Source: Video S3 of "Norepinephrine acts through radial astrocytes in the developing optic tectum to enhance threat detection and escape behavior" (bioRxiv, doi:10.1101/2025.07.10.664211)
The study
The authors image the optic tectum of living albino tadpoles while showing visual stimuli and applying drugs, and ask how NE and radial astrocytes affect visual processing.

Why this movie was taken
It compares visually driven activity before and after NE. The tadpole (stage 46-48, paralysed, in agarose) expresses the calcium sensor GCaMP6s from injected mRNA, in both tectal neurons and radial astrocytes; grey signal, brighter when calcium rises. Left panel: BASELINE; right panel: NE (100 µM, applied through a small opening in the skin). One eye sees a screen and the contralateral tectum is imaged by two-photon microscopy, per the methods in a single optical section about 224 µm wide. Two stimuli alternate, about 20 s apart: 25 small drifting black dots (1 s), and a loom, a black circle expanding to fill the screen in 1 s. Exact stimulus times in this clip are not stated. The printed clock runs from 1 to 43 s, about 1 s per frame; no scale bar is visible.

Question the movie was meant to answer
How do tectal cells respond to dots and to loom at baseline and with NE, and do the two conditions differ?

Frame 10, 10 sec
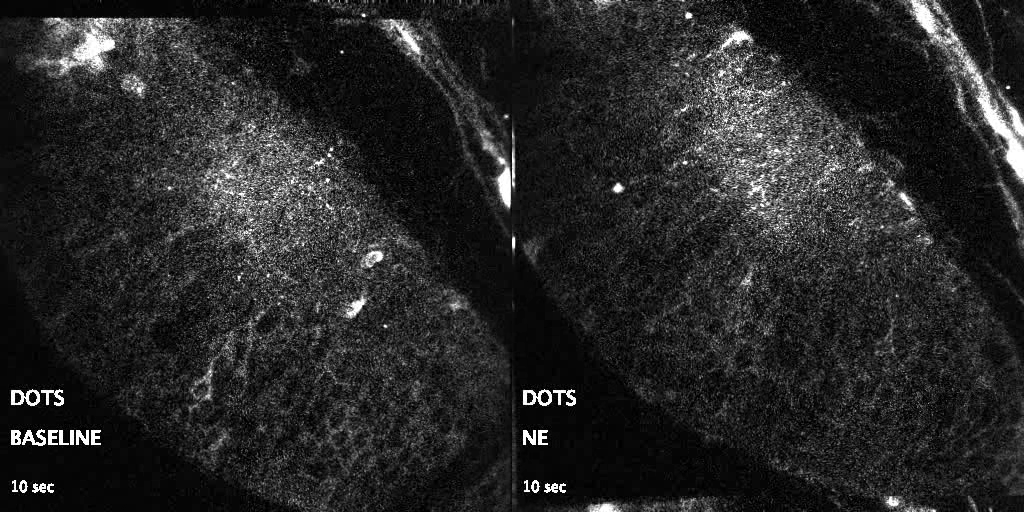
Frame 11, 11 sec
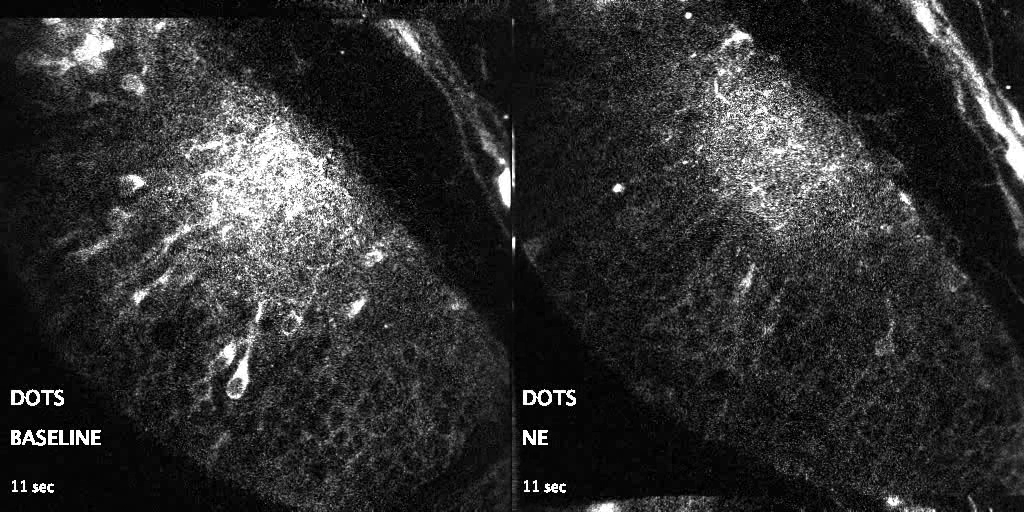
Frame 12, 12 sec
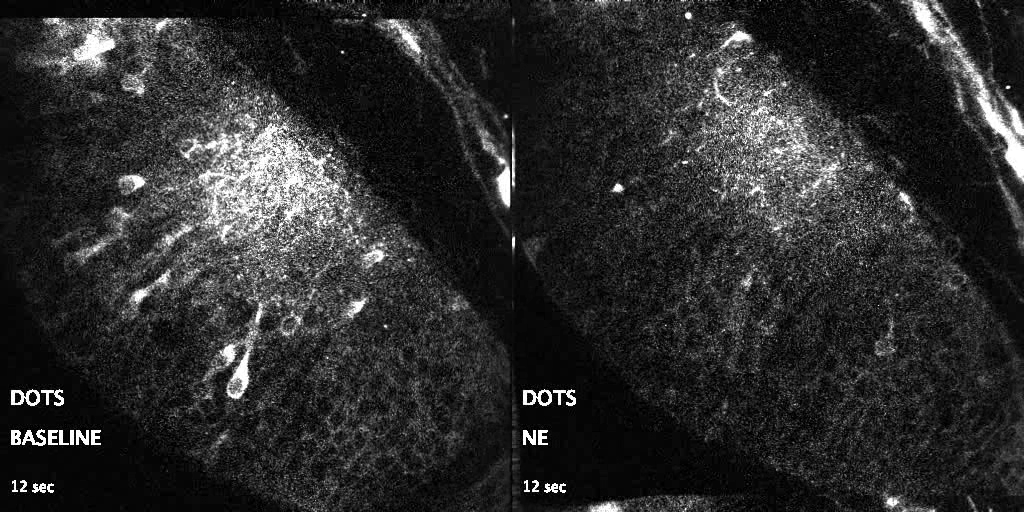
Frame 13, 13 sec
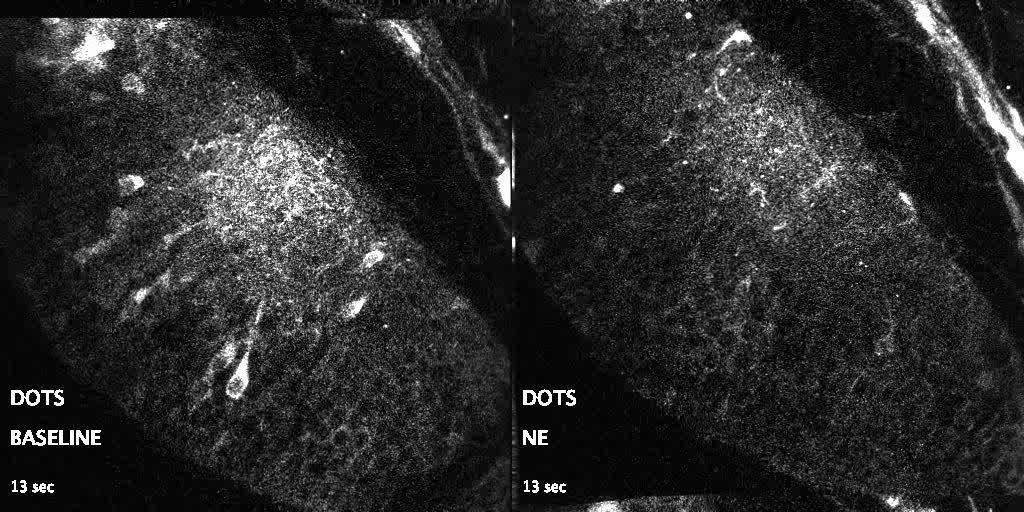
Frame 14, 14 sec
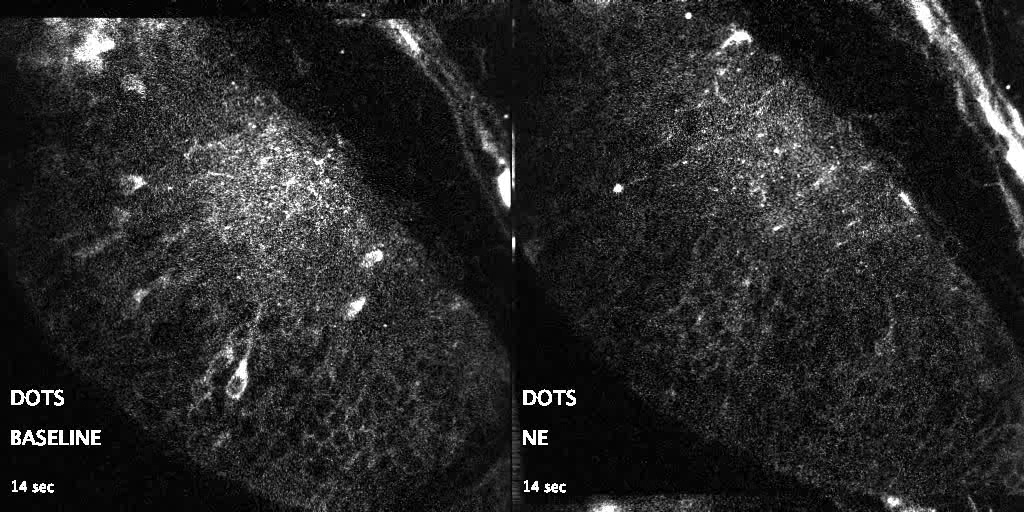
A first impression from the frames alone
With NE the dot response is weak but the loom response is preserved. Frames: dots raise neuropil calcium in both tecta at 10 s. At 11-12 s the NE rise is smaller and recruits almost no somata, whereas at 31-33 s the loom saturates the neuropil and recruits many somata and dendrites in both. Inference: poor expression or a general loss of retinal transmission should weaken both stimuli, so NE may raise the threshold for weak drive while sparing threat-like drive. A non-selective subtractive inhibition hidden by saturation at loom would look the same.

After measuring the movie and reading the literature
Norepinephrine dims dot responses, largely spares loom responses
In the one trial shown for each condition, a tadpole's visual midbrain with norepinephrine responds about half as strongly to small moving dots but about as strongly to a looming shadow, with fewer cells joining in for both; this is the main result the source paper itself reports.

What cannot be answered comes first. The movie holds one dots and one loom presentation per condition, the two views do not register, and dots and loom were never matched in drive. It cannot show that the same cells changed, that NE caused it, or why.

What is seen is clear. The optic tectum must separate drifting specks from an approaching predator. With NE the neuropil dots response peaks at 31 grey levels instead of 58, while the loom peak is 126 instead of 119, from a similar resting level. In stimulus-independent masks dots fall in 9 of 9 pairings; loom lies between 0.92 and 1.24 of baseline. Clipping is heavy at loom, and worse with NE, but later, nearly unclipped frames are almost identical. The dots/loom ratio within each panel falls from 0.57 to 0.19.

Loom is not wholly preserved. Bright objects in the cell layer fall from about 12 to 3 for dots and from about 17 to 12 for loom, and loom area shrinks by 14%. Objects are not verified cells. The reader's timing also needs a correction: at 10 s the NE dots rise is no smaller; the gap opens at 11 s, and the panels may be offset by part of a frame.

A single scale or subtraction of fluorescence fitted to dots underpredicts strong loom areas (568 and 545 blocks against 852), although scaling comes near at the lowest threshold (1175 against 1317). Subtraction of synaptic drive remains possible.

The source paper reports this as its headline: lower dots responses, fewer weak loom responders and greater loom preference in 8 animals. Serotonin does nothing (n=7), prazosin prevents the shift, and astrocyte activation mimics the dots loss and raises loom escapes.

The reader's raised threshold for weak input fits reduced transmitter release and the loss of weak loom responders. Two results in the paper count against threshold alone. An A1 blocker leaves the fall in mEPSCs and in active neurons but abolishes the preference shift. And dots of similar baseline strength diverge, as a trend, with motion coherence. I therefore put thresholding near 50% and pattern selectivity near 38%. 'Sparing threat' is not established: coherent dots are favoured too.

Related work on NE, astrocytes and adenosine covers the mechanism class in other circuits. The finding is sound, but already the paper's own; interest is low.

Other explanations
1. Selectivity for stimulus pattern (loom, coherent motion) beyond drive, e.g. spared inhibition by superficial interneurons, which the authors say often stay active: about 38%. For: points a-c above. Against: weak loom responders also vanish; coherent-dot responders also fall in number (Fig S2F), so 'threat-like' is not what is spared.
2. One scale factor or one subtraction of fluorescence, hidden by clipping: about 3%. Best fits to dots (x0.51; -47) predict NE loom area >45 of 568 and 545 blocks, observed 852; but at the low threshold >15 scaling predicts 1175 against 1317, not far off. Unclipped decay frames are equal. Subtraction of synaptic drive before a saturating neuron or sensor is not excluded; it belongs to the main account.
3. Focal-plane change, trial variation, habituation or time under recording as main cause in this clip: about 8%. For: unregistered views, one trial, fixed order, no vehicle panel; Fig 2B dots vary by trial. Against: 8 animals, repeated presentations; serotonin wash-on changes nothing (Fig S3, n=7), a useful control for application and time; prazosin prevents it.
4. Poor expression or bleaching: about 1%. F0 similar, loom retained.

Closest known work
Nearest: source preprint 10.1101/2025.07.10.664211 (opened): same movie, same result and same selectivity reading. Nothing of substance is left as new; only the neuropil quantification is unplotted.
PMC11142048 (passages read): NE acts through astrocytes and ATP-derived adenosine to lower release probability, PPF rises; mouse CA3-CA1, A1 receptor, no vision.
PMC6369103 (passages read): adenosine, by A1, suppresses low-frequency and passes high-frequency input; mouse piriform slice, no NE or vision.
PMC12889612 (passages read): in zebrafish, astrocyte-driven state weakens visual responses and makes motion integration leaky; no dots/loom contrast; cites the source.
PMC10089924 (opening only; not opened): NE, astrocytes and cortical state.

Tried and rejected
Saturation hiding a neuropil loom loss: rejected with decay frames. Mask choice driving the result: rejected, dots fall in 9 of 9 mask pairings. Fixed scale or subtraction of fluorescence: fails at the higher loom thresholds, scaling comes close at the lowest. Pairing cells across panels: failed. Verified soma counts: not obtained, objects only. Early NE onset: unresolved. 'Loom fully preserved': rejected, area and objects fall. Earlier tectal NE/loom report: none in the returned lists, which cover only open PMC titles and abstracts.

